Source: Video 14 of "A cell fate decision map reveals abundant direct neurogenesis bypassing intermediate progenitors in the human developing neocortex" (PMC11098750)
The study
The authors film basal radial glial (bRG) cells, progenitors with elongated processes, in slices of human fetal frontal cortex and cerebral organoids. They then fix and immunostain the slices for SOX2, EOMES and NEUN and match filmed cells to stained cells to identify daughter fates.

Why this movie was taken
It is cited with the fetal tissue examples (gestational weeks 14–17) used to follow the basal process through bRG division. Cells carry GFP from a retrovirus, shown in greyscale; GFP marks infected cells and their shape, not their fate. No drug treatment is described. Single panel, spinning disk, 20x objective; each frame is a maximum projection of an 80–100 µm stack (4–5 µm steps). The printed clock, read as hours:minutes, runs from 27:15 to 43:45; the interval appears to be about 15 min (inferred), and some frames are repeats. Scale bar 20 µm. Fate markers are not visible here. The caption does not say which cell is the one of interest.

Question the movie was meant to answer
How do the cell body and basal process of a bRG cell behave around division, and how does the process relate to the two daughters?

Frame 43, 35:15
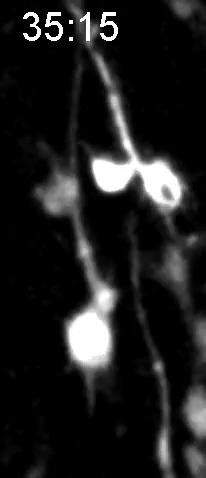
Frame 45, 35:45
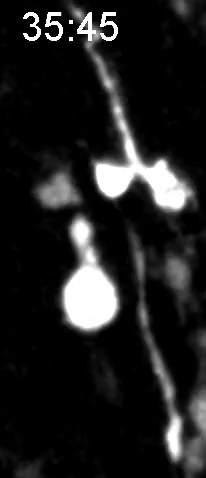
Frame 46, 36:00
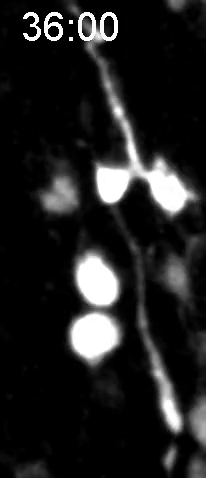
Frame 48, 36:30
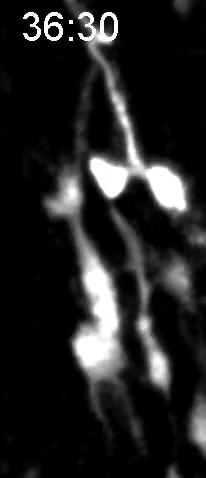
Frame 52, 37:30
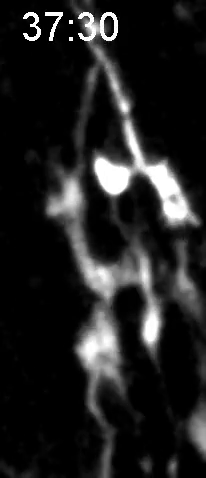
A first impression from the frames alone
The premitotic jump is largely cancelled: the apical daughter soon returns to the mother's old site and the basal daughter slides back toward it hours later. Seen: the mother's rear edge jumps about 13–15 µm basally between 35:15 and 35:45. By 36:30 the apical daughter lies roughly where the mother sat before the jump. By 41:30–42:15 the basal daughter's rear has extended back along its sister's flank. Established: mitotic somal translocation is commonly discussed as moving bRG cells outward. Inference: in this division the jump may separate the sisters transiently or position the spindle, rather than yield lasting net displacement of both somata. Tissue drift of several micrometres makes this uncertain.

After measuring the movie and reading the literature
Jump before division is only partly undone
A human brain progenitor jumped about 12–16 µm before dividing; the lower daughter was back near the mother's old place within half an hour, largely because the cell split along the line of the jump, while the upper daughter gave up only part of her lead, and in three of the five divisions measured the pair did not come back.

What speaks against the finding comes first. The upper (basal) daughter does not return to the mother's old place, the test on nuclei cannot be run because only cell shape is labelled, and in three of five divisions the pair keeps its displacement.

The mother jumps basally just before dividing: 13.6 µm raw by centroid, 11.8 µm by rear edge, about 12 µm after drift correction, or 16 µm against the preceding half hour.

The first half of the claim mostly holds in this cell. She splits along the jump axis. At 36:00 the sisters are 18 µm apart and their midpoint lies close to where the rounded mother stood, so the lower (apical) sister sits half a separation back, 1.5 µm from the 35:15 site, or 5 µm short with the earlier baseline, a gap largely closed within half an hour. Geometry accounts for most of this without active return. At anaphase this is 1 of 5 divisions; 0 of 4 others show it, and their jumps are long relative to sister separation.

The second half is weaker. Neighbouring cells drift apically by 5–7 µm by 42:15. After correction the basal daughter goes from about 19 µm at birth to 9–13 µm after 41:30 (12.5–17 with the earlier baseline), across 20 segmentation settings. The sister midpoint falls from +10 to +1–4 µm (+5–8 with the earlier baseline), the best evidence for the first reader. But most of the loss falls between 41:00 and 41:30, when overlapping outlines and my hand-set seeds change, and landmarks disagree by 2–6 µm. Part of it is stretching into a spindle.

In Video 10 the apical daughter later passes the mother's level and the basal one slides part way. In Video 1 the apical one returns but the basal one moves away. In Videos 9 and 15 neither returns. The late returns are movements after division that geometry does not explain. So apical return within hours is 2 of 4, and partial cancellation of the pair 2 of 5 including this movie. Drift in the comparison movies was only roughly checked.

The source paper reports jump frequency and direction, shows a cell like Video 9 staying up in Fig. 4a, and uses this cell in Fig. 5f (basal IP, apical bRG). I found no net displacement analysis. The nearest paper opened, PMC7467727, measures jump length and total migration, not each daughter against the pre-jump site. What remains is a caution for these five cells: jump length is not the displacement of each daughter. Cause and function are untested.

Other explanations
1) Active or passive recoil of the pair after translocation. For: midpoint from about +10 to +1–4 µm here, Video 10 similar (2 of 5), shift survives 20 segmentation settings. Against: basal daughter stays 9–17 µm basal; Videos 1, 9, 15 keep the pair displaced (3 of 5). About 0.2. 2) Drift alone. For: right sign, 5–7 µm; landmarks disagree by up to 6 µm at f64. Against: corrected basal loss of about 6–10 µm remains with the median. About 0.15. 3) Segmentation/overlap: left grey cell, side blob and both daughters project together. For: abrupt f66–68 change, hand-set seeds, truncated outlines. Against: clear spindle beside its sister from f68. About 0.3 as a major contributor. 4) Fate-linked movement: Fig. 5f marks the basal, process-inheriting daughter IP and the apical one bRG. One cell, untestable. About 0.1. These overlap and need not sum to one.

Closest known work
Nearest: PMC7467727 (opened): human oRG cells in culture, MST jump length and total migration from original position measured, with mother's start and both daughters marked. Same: jump and position after it. Differs: passages read do not compare each daughter with the pre-jump site. PMC11098750 (opened, source): same cell; MST frequency and direction, not net displacement. PMC6710321 (opened): review treats MST as positioning progeny basally, upper cell keeping the process; no return in passages read. PMC5290330 (opened): process behaviour in human neuroepithelial and radial glial division, no MST net measure in passages read. Hansen 2010, Betizeau 2013, Ostrem 2014 did not appear in my searches and were not read. Left as new: only the per-daughter bookkeeping, in one cell plus four rough comparisons.

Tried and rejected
Fixed-template drift tracking clipped at its search limit; replaced by sequential matching. Bright upper-right pair rejected as landmark: it moves and fragments. f43 as the only baseline rejected (mother already moving); both baselines now given. Full return of basal daughter rejected. My first wording, apical return complete at anaphase, narrowed: baseline-dependent here and 0 of 4 elsewhere. My earlier idea that only short jumps are undone is dropped because of Video 10. Threshold, smoothing and opening varied over 20 settings without changing the late result; seed position not varied. Video 13 not scoreable. f76–77 not measured.

